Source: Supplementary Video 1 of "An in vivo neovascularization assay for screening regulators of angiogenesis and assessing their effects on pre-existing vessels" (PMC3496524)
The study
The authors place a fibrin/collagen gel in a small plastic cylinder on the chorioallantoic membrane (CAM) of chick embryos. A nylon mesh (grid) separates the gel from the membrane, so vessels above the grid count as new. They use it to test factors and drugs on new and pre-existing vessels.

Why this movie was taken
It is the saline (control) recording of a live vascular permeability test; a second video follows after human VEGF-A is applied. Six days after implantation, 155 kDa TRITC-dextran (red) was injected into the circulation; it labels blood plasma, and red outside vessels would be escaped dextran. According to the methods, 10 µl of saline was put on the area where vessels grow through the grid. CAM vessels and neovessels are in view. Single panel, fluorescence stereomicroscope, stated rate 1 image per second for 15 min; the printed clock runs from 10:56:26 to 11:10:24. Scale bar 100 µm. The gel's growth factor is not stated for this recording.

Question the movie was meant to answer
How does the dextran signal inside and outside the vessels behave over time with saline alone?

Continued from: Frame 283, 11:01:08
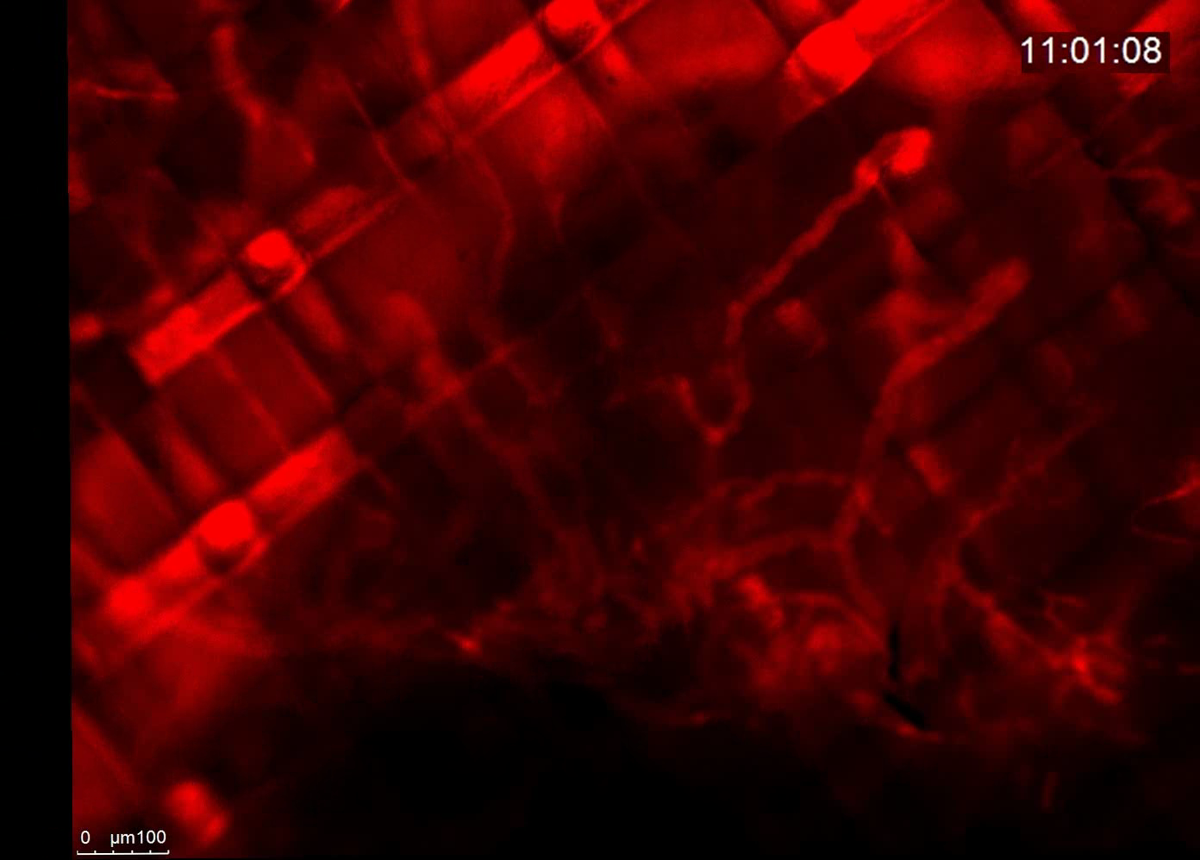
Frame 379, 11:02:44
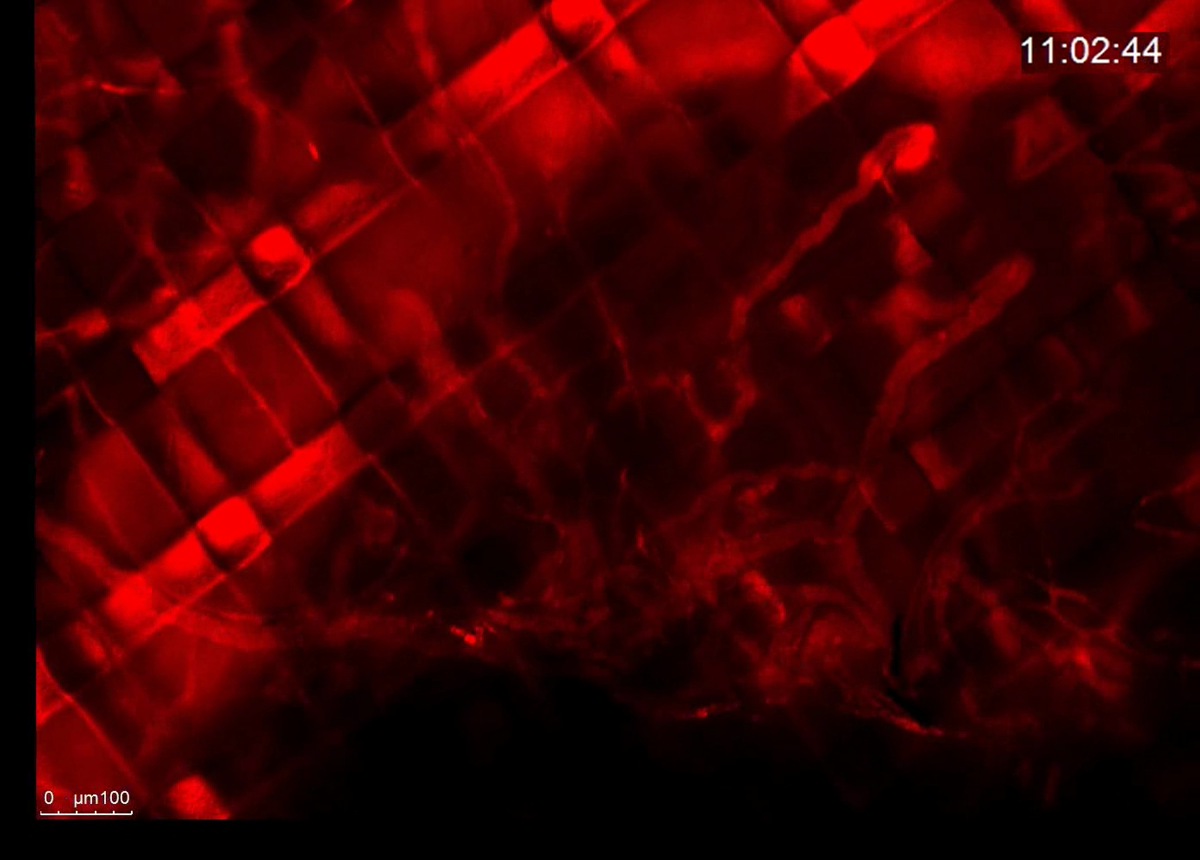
The neovessels keep filling the same tubes while the membrane goes through a series of lurches. It swings back by about 30 µm at 11:01:10 and the fine vessels sharpen, confirming that the veil was defocus. It lurches again by some 60 µm at 11:01:52, and by roughly 100 µm at 11:02:22, when the whole field blurs, returning within a few seconds each time. Such large, unevenly spaced and quickly reversed swings fit bouts of embryo movement, though handling is not excluded.

The dark tissue ends only slightly brighter, and no halo follows any lurch around the winding vessel or its neighbour, so mechanical stretch has not visibly torn their walls. The tangle gains about 10%, roughly in step with its surroundings this time, so it adds little for or against local accumulation.

A broad curved vessel and a thin branch lie within the hazy patch beside the lower mesh strand, as they did at the start. At least part of that haze is therefore plasma inside vessels. The wide neighbour shows brighter margins and a dimmer core for longer stretches, which again fits red cells excluding dextran from the centre, or tracer at the wall.

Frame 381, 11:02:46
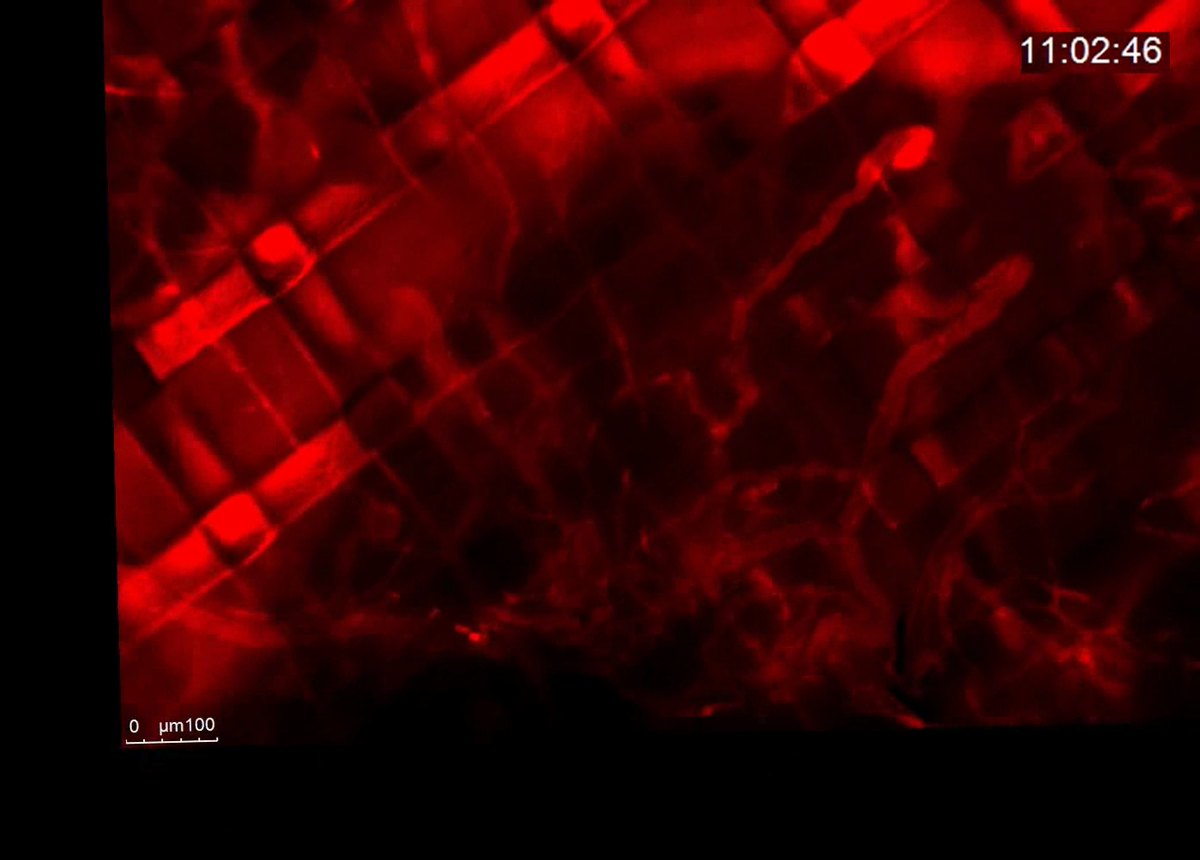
The membrane, neovessels and mesh lurch together again, this time by roughly 115 µm within two seconds and with a turn of about one degree. It is the largest single jump so far, but it comes only 24 seconds after an excursion of similar reach, so it belongs to a cluster of movements and does not break a long calm. Clustered lurches of uneven spacing fit a bout of embryo movement, although renewed handling could do the same.

The walls give no sign of opening under this mechanical stress. The winding vessel, its looped end and its wider neighbour keep their courses and still hold dextran, with dark tissue around them. The broad curved vessel and thin branch by the lower mesh strand soften, as do parts of the tangled base, while the upper mesh and wide neighbour stay fairly crisp. That uneven loss points to tilt or differing depths, not local leak or lost flow. Vessels missing beyond the mesh have left the field. Two seconds is too short to judge slow leak.

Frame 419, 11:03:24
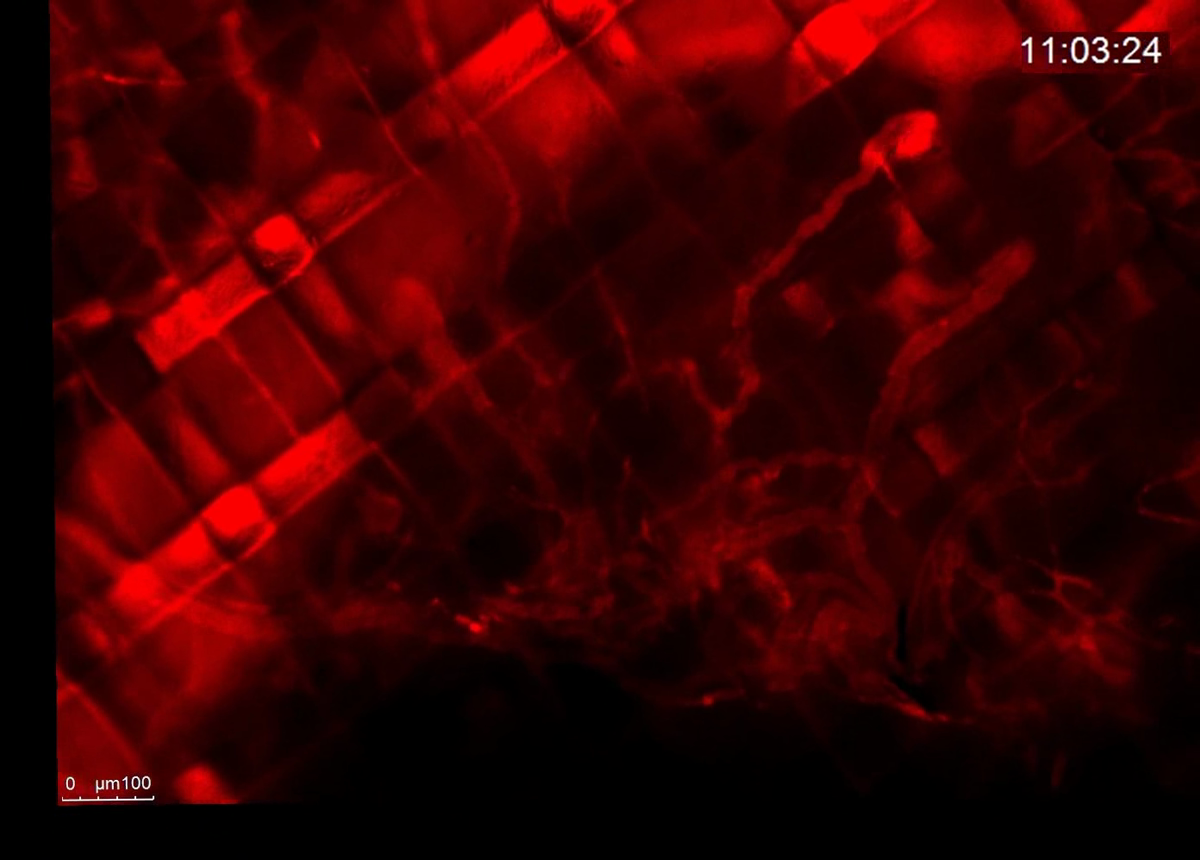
The membrane swings back after the big lurch, moving roughly 110–120 µm within six seconds and then wandering by only about 10–25 µm for the next half minute. Such a quick return of vessels and mesh together, close to the size of the jolt, suggests tissue recoiling around a resting position. Embryo or amnion movement would do this, though released handling could too.

The neovessels still hold their dextran after being displaced and returned. The arched vessels at the tangled base and the broad vessel by the lower mesh strand regain their edges, while a small loop beyond the winding vessel's end blurs. This opposite change fits tissue tilting through the focal plane better than local leak or lost flow.

The haze around the broad vessel shows no steady spread, and vessel and mesh signal regained at the edge of the field was only out of view, so it is not new filling. Slow seepage remains unresolved.

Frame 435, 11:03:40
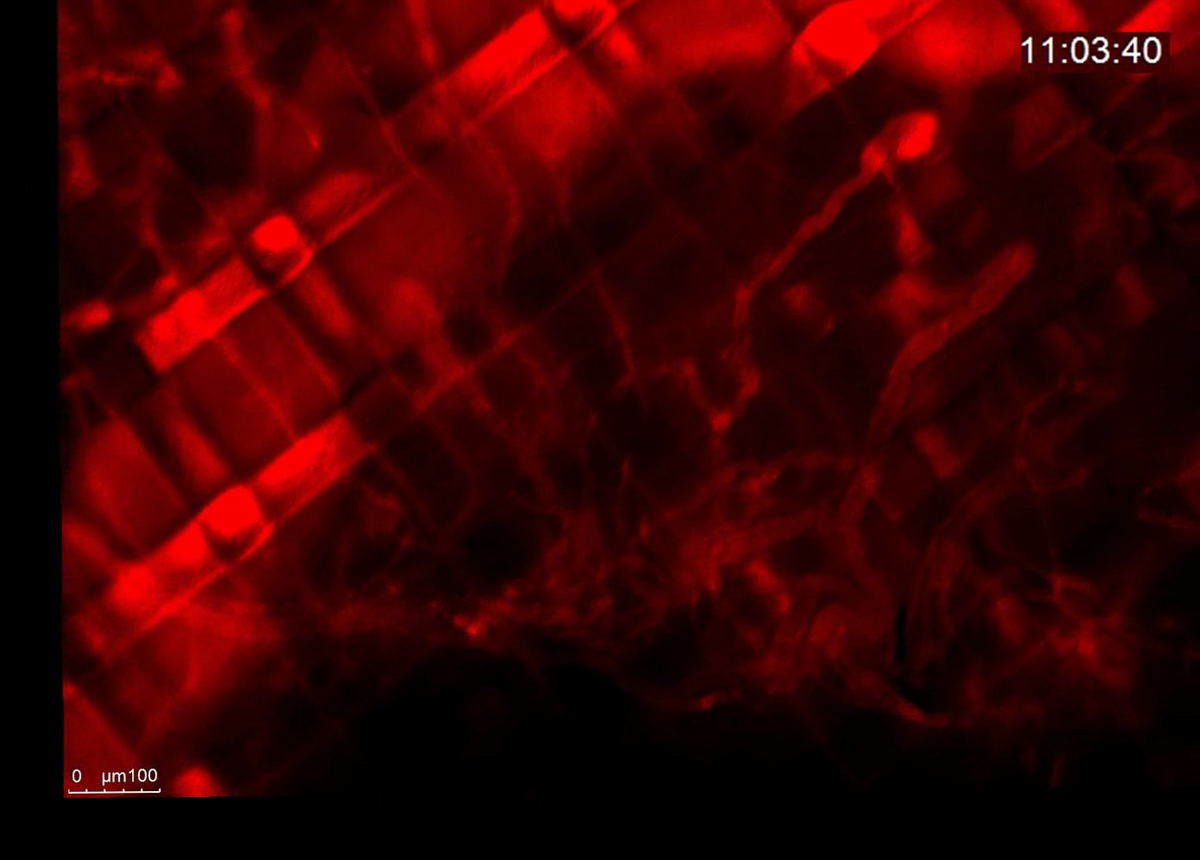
The membrane again moves between a near-resting position and a displaced one. Vessels and mesh shift together by about 40 µm within two seconds, settle with a drift of some 10 µm, hold almost still for about eight seconds, then jolt back by roughly 40 µm, ending within about 10 µm of where they began. Focus follows position: the broad vessel by the lower mesh strand and its thin branch are crisp during the hold and soft at both ends. Movement that repeats along much the same path, with linked depth change, fits embryo or amnion contractions somewhat better than irregular handling, without proving it.

The neovessel walls still seem to retain dextran. While focus held, the broad vessel kept clear margins and the haze around it did not grow, so its present blur is not escaped tracer. The winding vessel and wider neighbour keep their courses. Such short clear windows cannot reveal slow seepage.

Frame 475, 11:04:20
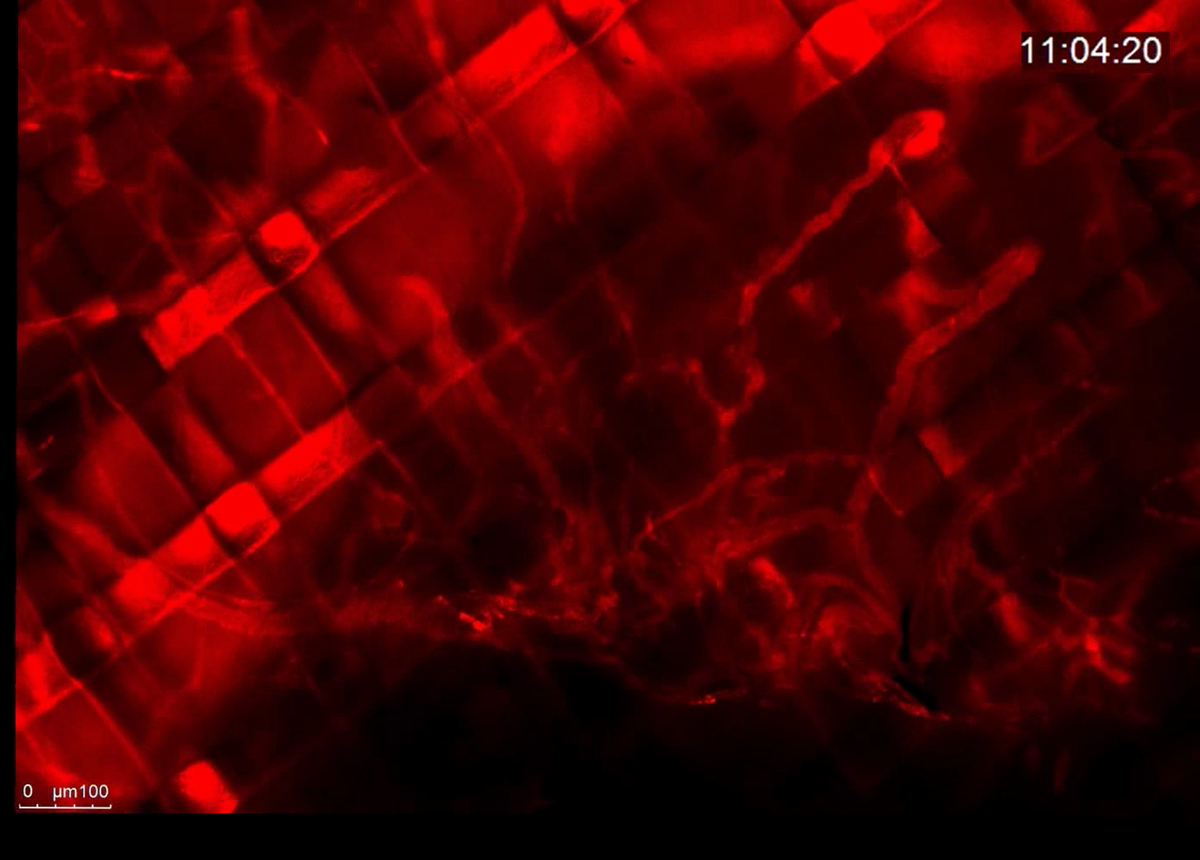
The tangled neovessels and the large mesh opening by the upper strand again gain dextran signal while other tissue stays level. After bouncing by about 30 µm out and back in the first four seconds, the membrane slides some 40 µm and is nearly still from about 11:03:56 to 11:04:16. From 11:03:48 to 11:04:16 the dark tissue and the vessels beside it barely change, yet the tangle rises by about 11% and the opening by about 8%. Some of this could be sharper focus in the tangle, but the same two places gained during the earlier still spell, which favours slow local accumulation.

In the last four seconds the preparation moves another 20 µm and the whole field brightens together, dark tissue included, by about a quarter of its median level. A change this sudden and uniform is probably optical or a fluid-depth effect, not leak; whether saline was added here is not shown.

As focus returns, the broad vessel beside the lower mesh strand can be followed across that strand toward the tangled base. The thin branch from the winding vessel's loop still fades into straight-edged patches near the wide neighbour, so their connection remains uncertain.

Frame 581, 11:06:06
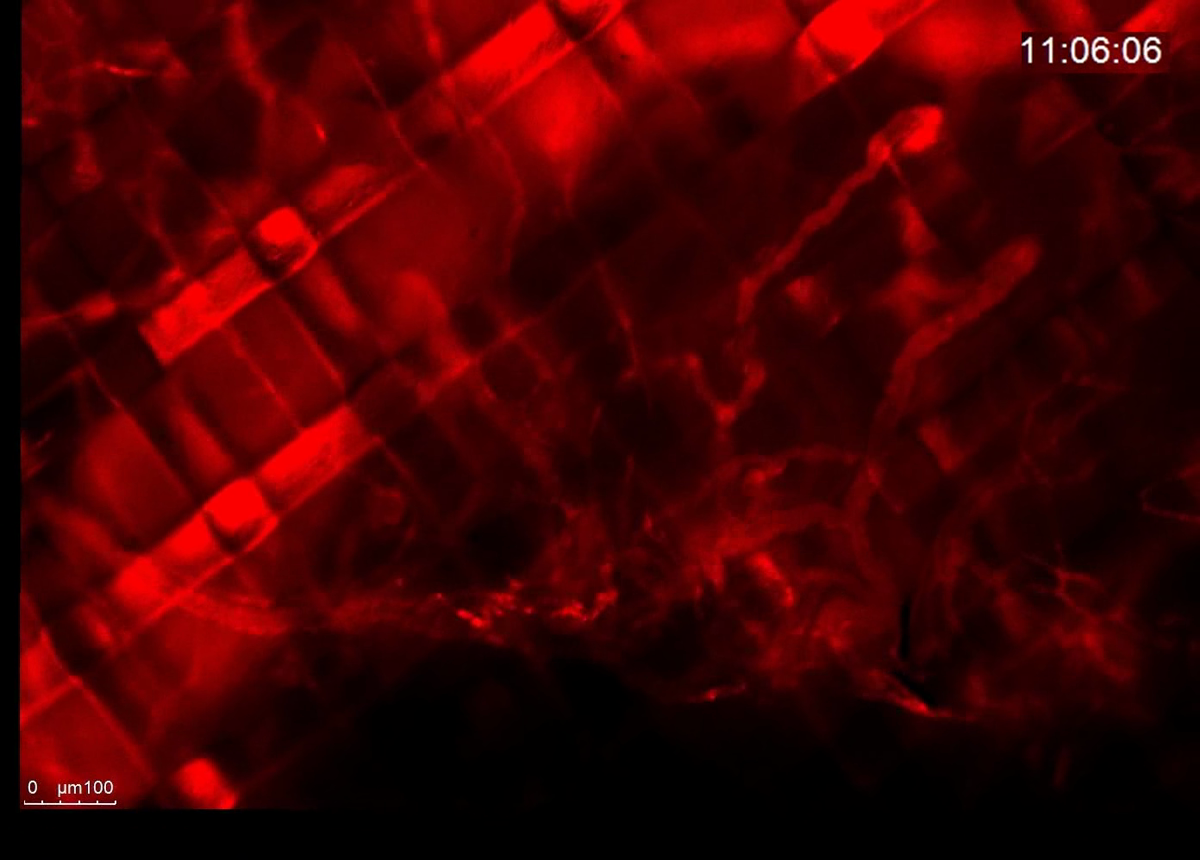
The tangled neovessels are accumulating dextran signal faster than the tissue around them. The sudden whole-field brightening fades by about 11:04:46, and the dark tissue ends slightly dimmer than at the start, yet the tangle ends about 15% brighter. This is not a single quiet interval: the preparation swings by some 60–80 µm around 11:04:30, by about 50–60 µm around 11:04:40 and 11:05:00, and briefly by about 25 µm at 11:05:56. The movements are irregular, as bouts of embryo motion could be.

Compact bright points between the broad vessel and the tangle become brighter and more numerous. They can be seen in each sharp frame from 11:05 on and survive the blurs in place, so a passing focus change does not explain their persistence. Dextran taken up by endothelial or perivascular cells, or trapped at damaged or immature walls, is probable; plasma in tight bends would not readily gain signal while neighbouring vessels do not.

The haze beside the broad vessel does not spread into a clear halo, and the winding vessel stays sharply bounded against darker tissue. Any escape is therefore slow and local, not general.

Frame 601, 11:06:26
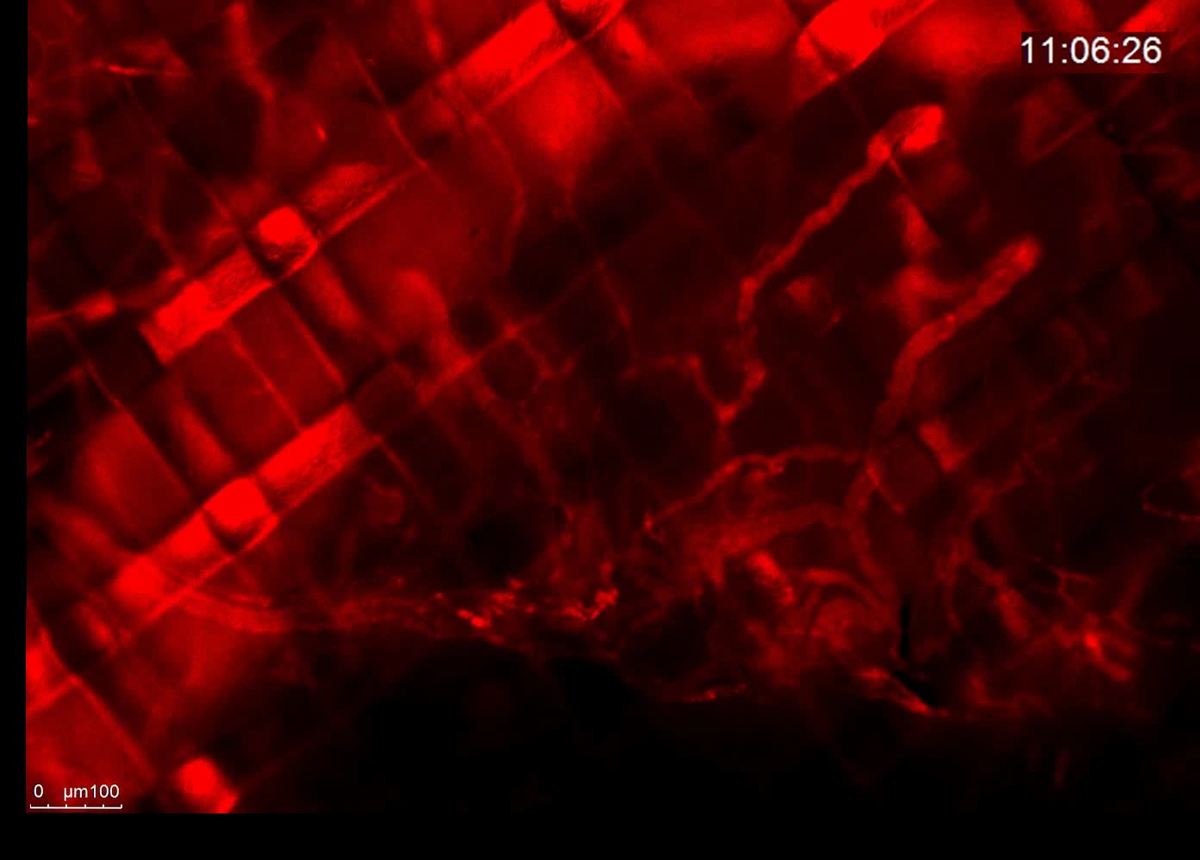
The neovessels still hold their dextran, and this calm spell gives another good look at their walls. The membrane wanders by less than about 10 µm over 20 seconds, with no jolt, yet the winding vessel and the tangle sharpen, probably through a slight depth change. A narrow arched vessel, blurred before, can now be followed from the tangle to the wide neighbour, so the two probably share a perfused path, although overlap in depth could mimic a junction. It lay along this course before, so it is not new growth.

The bright points near the tangle stay compact and in place. Plasma gaps moving between blood cells would shift, so fixed bends, or dextran held in cells or at the wall, fit better. Around the broad vessel by the lower mesh strand, the haze neither spreads nor brightens, and a faint branch shows within it. That again argues against fast leak under saline, though 20 seconds cannot reveal slow seepage.

